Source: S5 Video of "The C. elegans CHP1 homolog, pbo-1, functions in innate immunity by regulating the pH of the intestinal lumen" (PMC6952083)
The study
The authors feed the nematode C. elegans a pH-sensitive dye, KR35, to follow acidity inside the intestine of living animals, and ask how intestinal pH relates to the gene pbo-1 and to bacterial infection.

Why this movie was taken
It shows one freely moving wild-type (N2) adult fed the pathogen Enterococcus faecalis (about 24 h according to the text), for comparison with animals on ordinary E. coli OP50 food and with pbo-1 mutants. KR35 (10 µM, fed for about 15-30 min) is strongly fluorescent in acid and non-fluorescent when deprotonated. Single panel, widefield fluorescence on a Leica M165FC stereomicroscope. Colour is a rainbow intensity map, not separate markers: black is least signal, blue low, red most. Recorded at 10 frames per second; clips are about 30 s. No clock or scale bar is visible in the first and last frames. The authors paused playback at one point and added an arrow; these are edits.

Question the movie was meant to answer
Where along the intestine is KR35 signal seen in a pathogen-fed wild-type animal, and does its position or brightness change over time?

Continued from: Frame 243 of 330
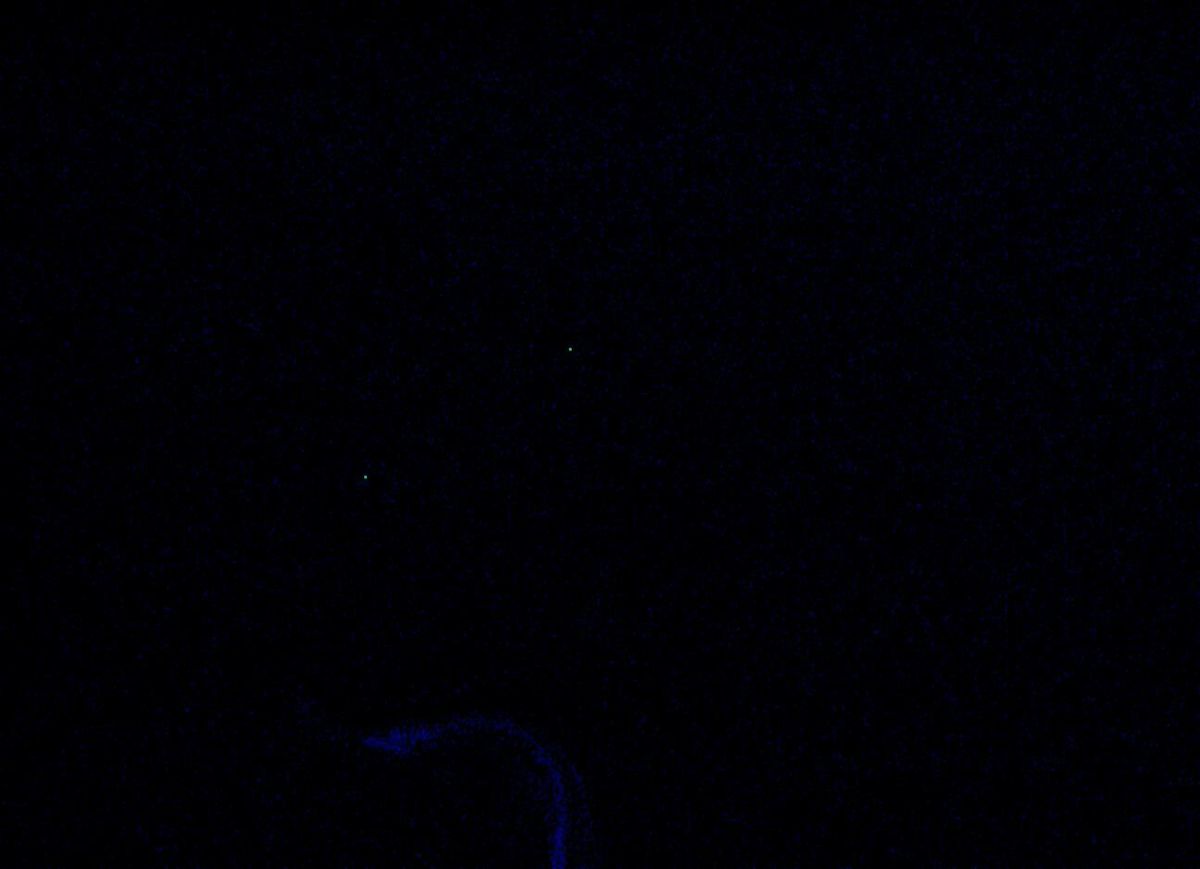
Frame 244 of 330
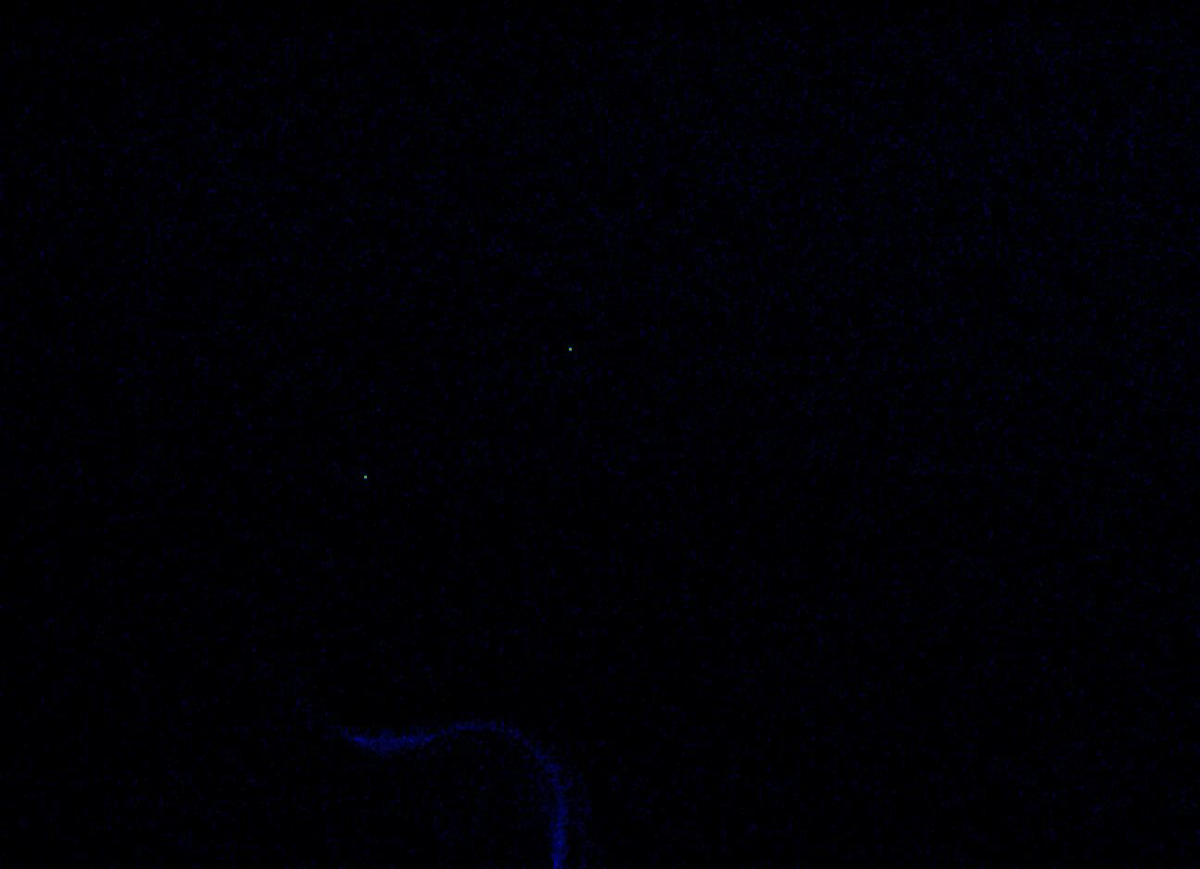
The worm keeps crawling forward, and the front of its intestine shows no new acid event. Over 0.1 s the swelling near the head advances by roughly half its own width, while the large bend behind it stays almost in place. The body is therefore still sliding along its track under body-wall muscle force, with no sign of another plate shift. The front edge of the swelling now tilts toward the side to which the very faint tip swung last time. The tip is still on that side, which makes a real foraging head bend more likely than noise.

KR35 signal in the visible gut stays near the bottom of the scale, and no peak enters from behind. The swelling's front looks tapered again, so its brief bluntness was probably posture or noise. With the posterior gut still out of view, this shows only that the front remains weakly fluorescent after the wave.

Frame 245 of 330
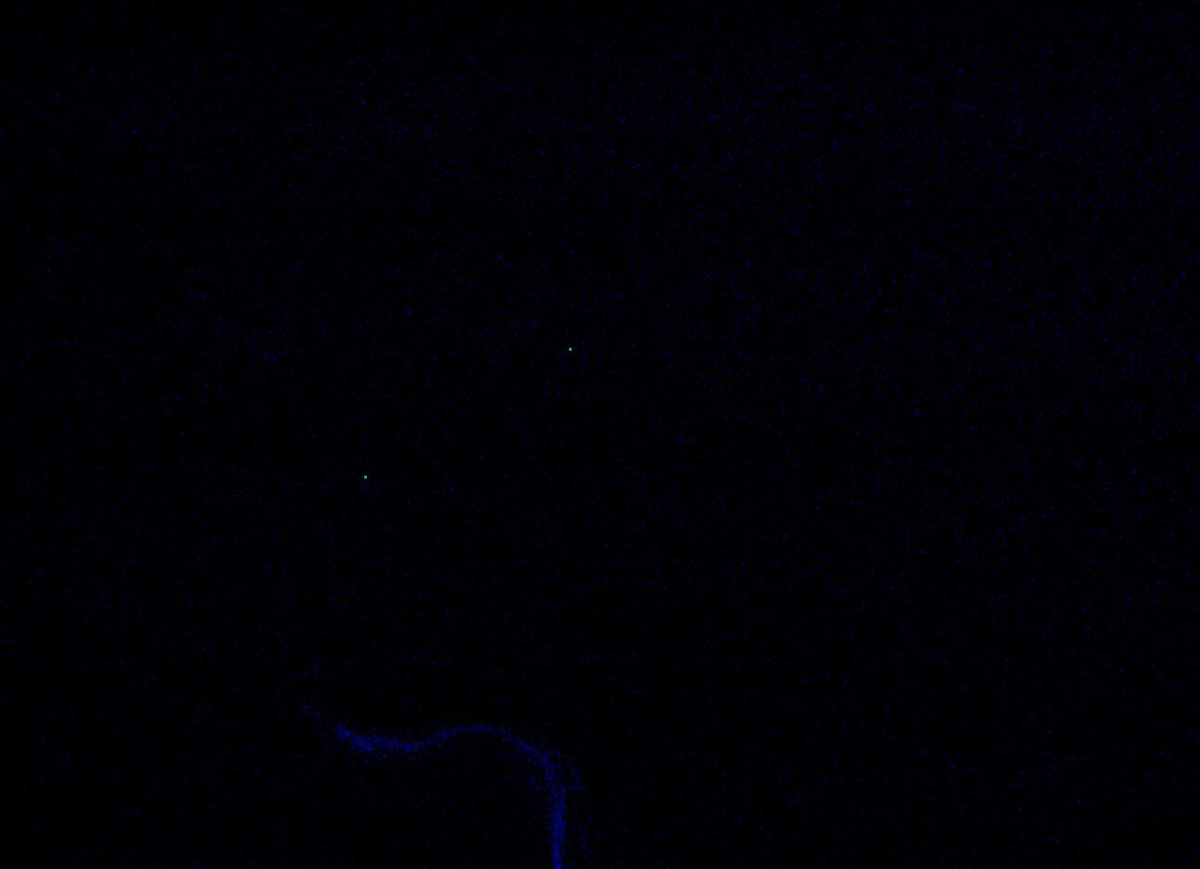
The worm keeps crawling forward, and the front of its intestine stays weakly acidic at most. Over 0.1 s the swelling near the head slides ahead by about half its own width while the large bend behind it barely shifts, so the body-wall muscles are still moving the body along its own track. The front of the swelling now turns further toward the side where the faint tip lies, as expected if the gut is following the head into a new bend.

A very faint patch is clearer ahead of the swelling, separated from it by a dim gap. It could be part of the pharynx, with trapped dye or autofluorescence, which would favour the swelling being the first intestinal ring rather than the terminal bulb, but it is close to noise. The swelling looks slimmer, probably from posture or rotation. KR35 signal stays near the bottom of the scale, with no peak arriving from behind, and the posterior gut remains out of view.

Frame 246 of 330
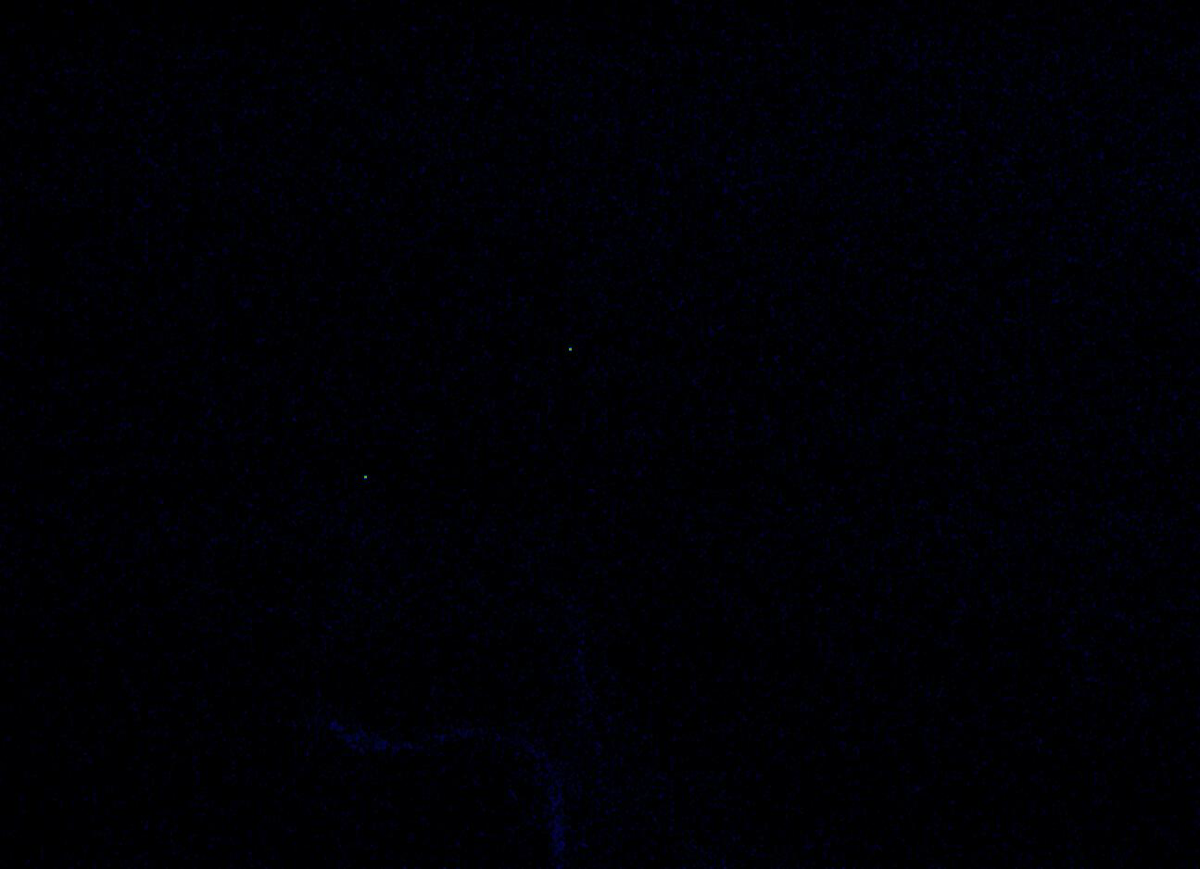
The front of the intestine probably did not change its pH in this 0.1 s step. KR35 signal drops along the whole visible gut at once, while the swelling and the large bend behind it stay where they were. A second, fainter stretch appears beside that bend, running parallel to the body segment behind it. It fits a displaced copy of that segment, with very faint signal where the shifted swelling should lie. Signal split between two positions explains the dimming better than protons leaving the lumen.

The body-wall muscles are unlikely to have made this jump: the offset is far larger than the crawling steps just before it and mostly sideways to the head's direction. The plate was probably moved to bring the animal back into view. A diffuse faint patch beyond the bend may be more of the body entering the field, but it is too weak to tell whether the posterior gut is still acidic.

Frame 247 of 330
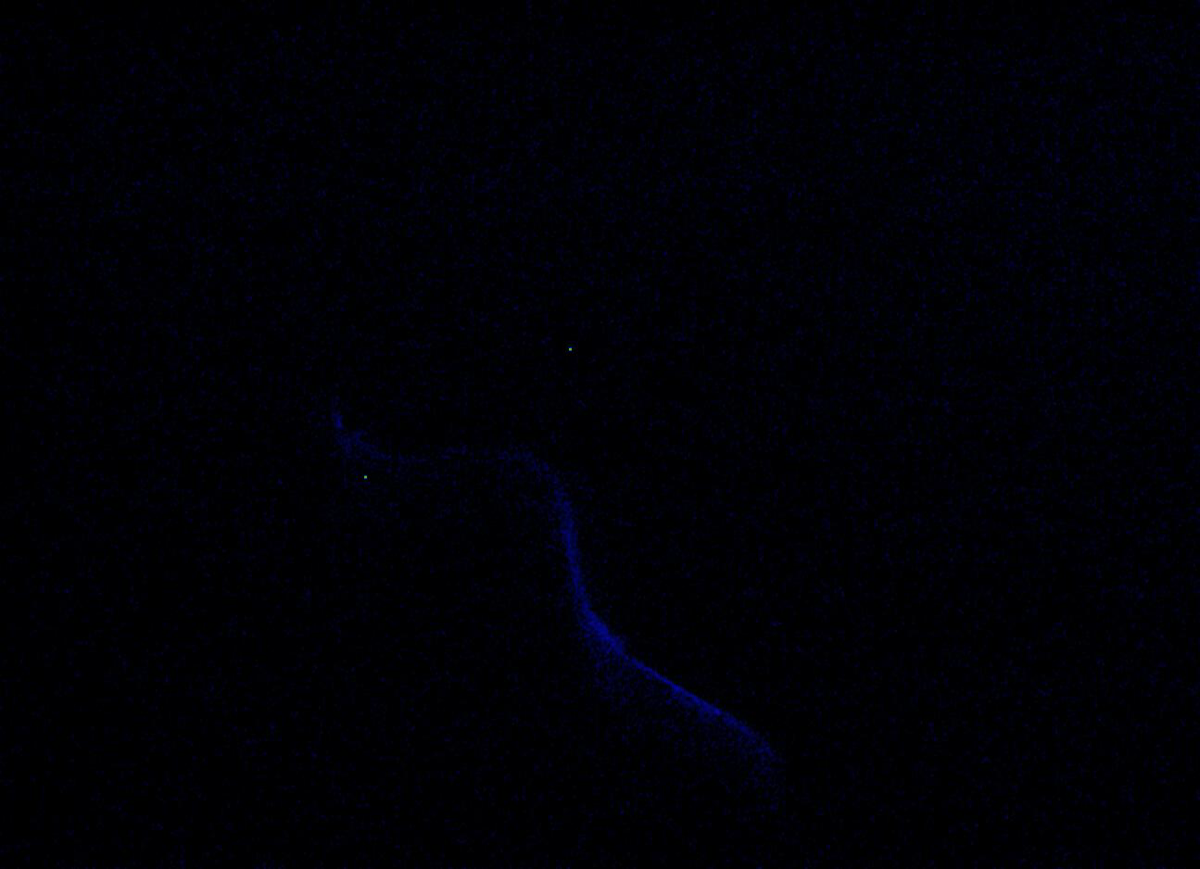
The posterior intestine is back in view and still carries the stronger KR35 signal, so the between-wave pattern probably persisted while it was out of sight. Signal is faint from the head to the front bend, rises beyond it, and is clearest along the rear half, with no separate peak near the pharynx. All of it remains low on the scale. Haze along one side of the rear gut suggests that positions are still blending, so its level cannot be compared with the mid-scale values before the wave, and the general brightening in 0.1 s is not acidification.

The body-wall muscles did not make this move. The head and front bend shifted together by a large distance, mostly sideways, with their shape kept, towards where the faint second outline had appeared. This supports that outline, and the diffuse patch beyond it, being the body entering view during a plate shift. The head end now looks forked, which could be a bend or residual blending.

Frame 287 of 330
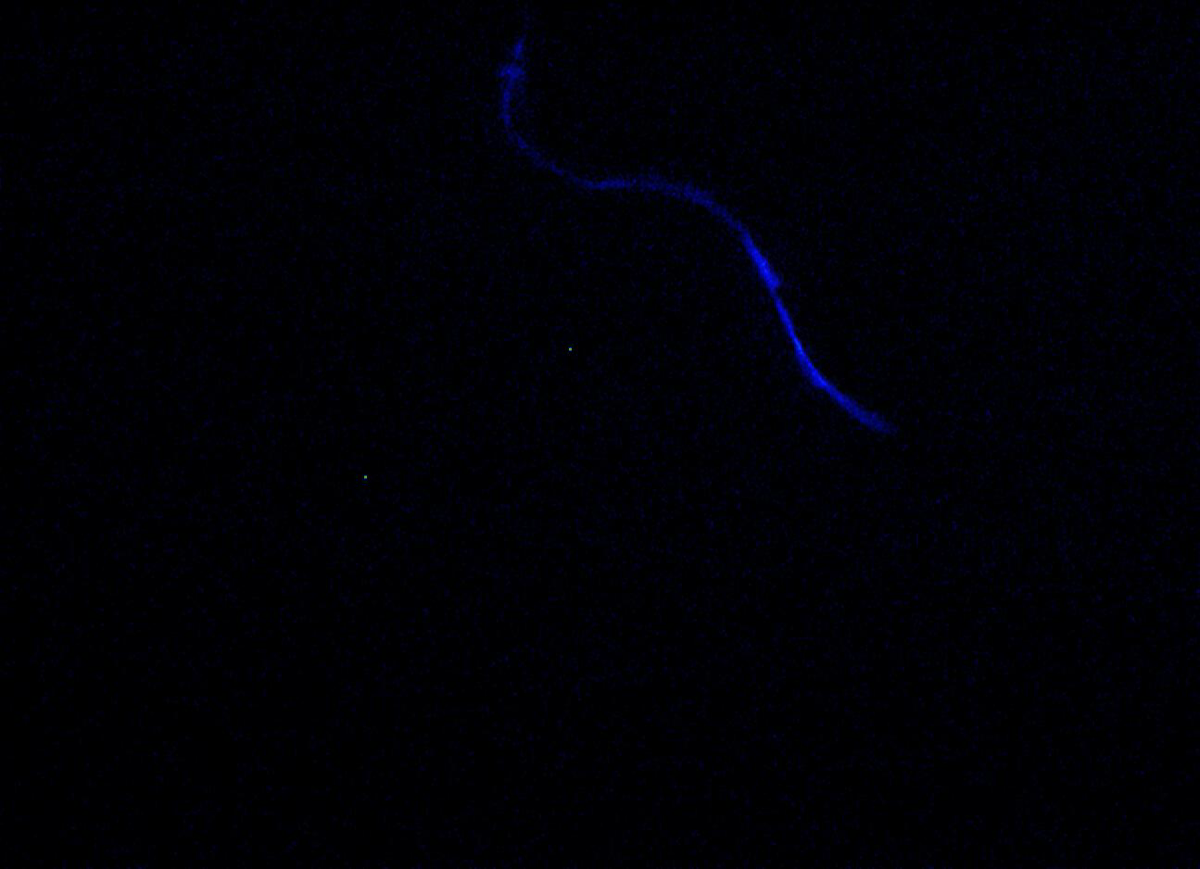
The intestine is holding its between-wave pattern. Now that the outline is sharp, the rear gut carries the strongest KR35 signal, from the small side bulge backward, and the rich stretches keep their places along it while the body bends. No peak travels forward, and the front gut stays at the same low level throughout. The hindmost gut and the swelling at the front brighten slightly over the interval, too gradually for a wave. The rear still sits low on the scale several seconds after the signal returned. Its slow rise fits gradual re-acidification, but better focus as motion slows or lost dye remain open.

The body-wall muscles drive sustained forward crawling for nearly 4 s, alongside some probable plate shifts. Bends pass from head to tail, and a similar posture recurs after about 2.7 s, roughly one undulation cycle. The head's forked look resolves into a swelling with a narrow tip ahead, so the fork was probably blending. The narrow tip fits dye or autofluorescence in the pharynx just ahead of the first gut ring.

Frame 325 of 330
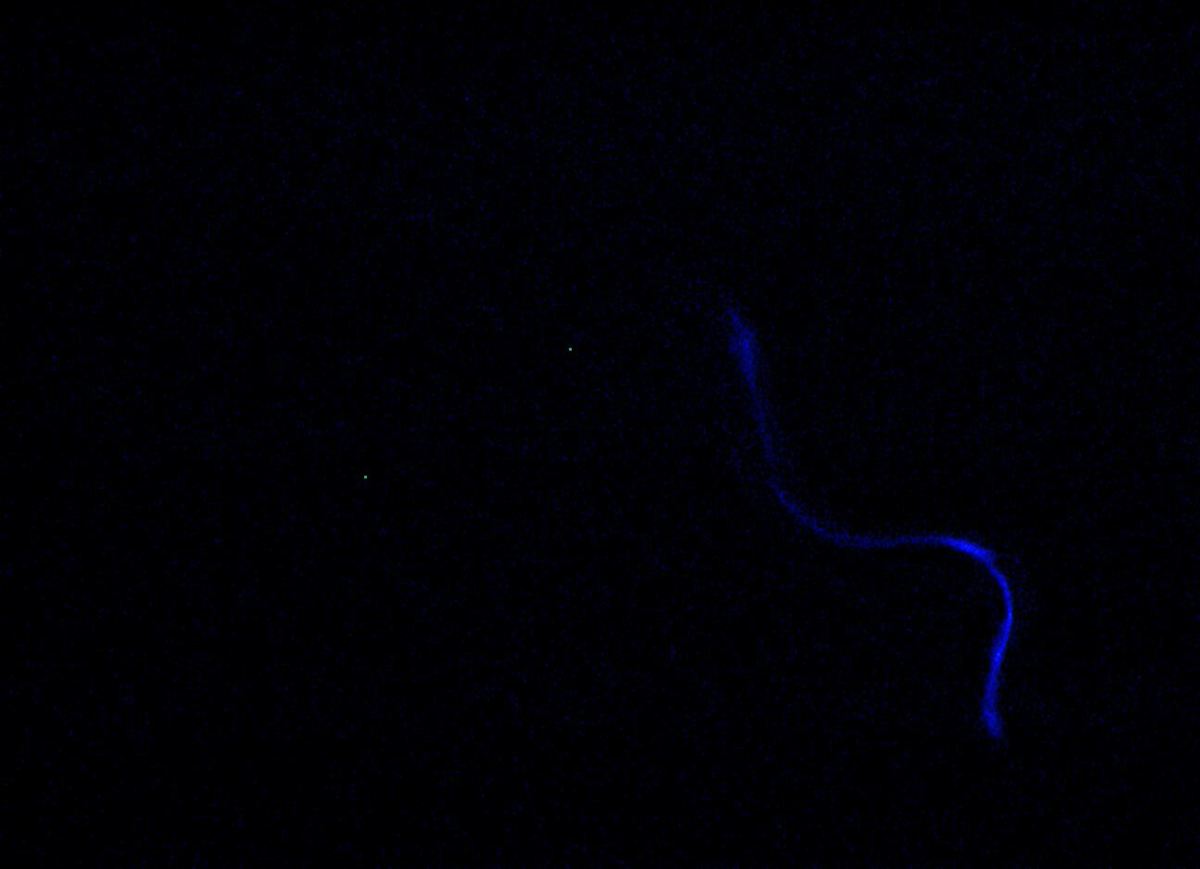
The worm pauses for about 0.7 s, is carried by a probable plate shift, and then reverses twice, while its intestine keeps the between-wave pattern. In the first reversal, lasting about 0.7 s, the body slides tail first by nearly a fifth of its length: the tail extends along the agar as the head retreats, and bends deepen behind the head and at mid-body. The body then nearly stops for about half a second. Over the last second it again slides tail first through nearly fixed bends: the head retreats and straightens, and the bulged KR35-rich stretch moves tailward from one bend toward the next. Backward command interneurons such as AVA probably drive both. The larger displacements of the whole animal are probably plate shifts, and the mid-interval fading again coincides with a doubled outline.

The rich stretches keep their order within the posterior gut, still low on the scale, and the front stays weak, so reversing direction does not visibly redistribute the acid signal. No second wave appears. Only about 17 s have passed since the first reached the front, well short of 45-50 s, so one wave neither measures the rhythm nor shows that infection altered it.

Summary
The *C. elegans* intestine keeps its lumen acidic by moving protons across gut-cell membranes. In earlier work, the posterior KR35 signal moved to the anterior gut about every 50 s, within the defecation cycle, and stayed there for 3-7 s (PMC9374441). Playback is frozen for 3.0 s during the wave; times here leave that out.

From the start to about 11 s, KR35 signal lay mainly in two stretches of the posterior gut while the worm crawled, reversed briefly and crawled on. The forward stretch dimmed for about 1.5 s and recovered, with opposite changes at mid-body. At 11-12.6 s the peak travelled forward to the most anterior gut while the rear emptied and the body shortened by about 7%, probably the posterior contraction. It stayed at mid-scale there for only about 1 s. From about 13.4 s it returned, reaching the posterior half by 15.4 s while the worm reversed. At about 15.5 s the tail tip lost half its signal, and a faint patch stayed on the agar, probably expelled gut contents. Until 29.5 s the posterior pattern persisted whenever the rear was in view, but dimmer than before the wave, and no second wave appeared. Proton transport probably contributed to the wave, though movement of luminal dye could look similar. Fading over 0.1-0.2 s accompanied probable plate shifts and was not evidence of pH change.

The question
The movie answers this partly. It is clear about position: KR35 signal is mainly posterior between waves (frames 50 and 325), moves to the most anterior gut during one wave (frame 162), and returns to the rear (frame 202). Opposite changes at the two ends of one body exclude simple blur.

It is less clear about brightness. The rear reaches mid-scale before the wave and stays low after it, but pH, dye amount and focus cannot be separated. Frames 8 and 244 show why caution is needed: blended positions in one, the rear out of view in the other. The paper's OP50-fed wild-type movie shows a similar wave, much higher on the scale, and its rear is bright again within about 5 s. In the *pbo-1* movie on *E. faecalis*, signal stays at one end in every frame sampled. These are single animals, so they illustrate an infection or mutant effect without measuring it, and one wave gives no cycle period.

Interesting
1. The acid peak moves as a body of signal, with the rear emptying as the front fills, and it crosses the front half in about half a second as the body shortens. Posterior muscle contraction might push luminal fluid and dye forward, rather than local proton transport making all of the change. The earlier exchange between the forward stretch and mid-body also suggests fluid can shift. I am fairly sure of the pattern, unsure of the cause. Feeding KR35 with a pH-insensitive dye and imaging their ratio would separate the two.

2. The posterior gut does not regain its mid-scale signal for at least 12 s after the peak returns, although it creeps upward, and the hindmost gut stays well below its earlier level. Re-acidification may be slow, or dye may have been expelled or bleached. Confidence is low, since focus varied. Immobilized worms followed ratiometrically over several cycles, with and without proton-pump knockdown, would test this.

3. The worm reversed as the anterior signal began to return and crawled forward after the probable expulsion. In earlier work, backward movement peaks between the two body contractions and forward movement follows expulsion (PMC4657007), so the two are plausibly linked. The worm also reversed at other times, so chance remains possible in a single cycle. Tracking many cycles alongside gut calcium imaging, in wild type and defecation mutants, would show whether infection alters this coupling.

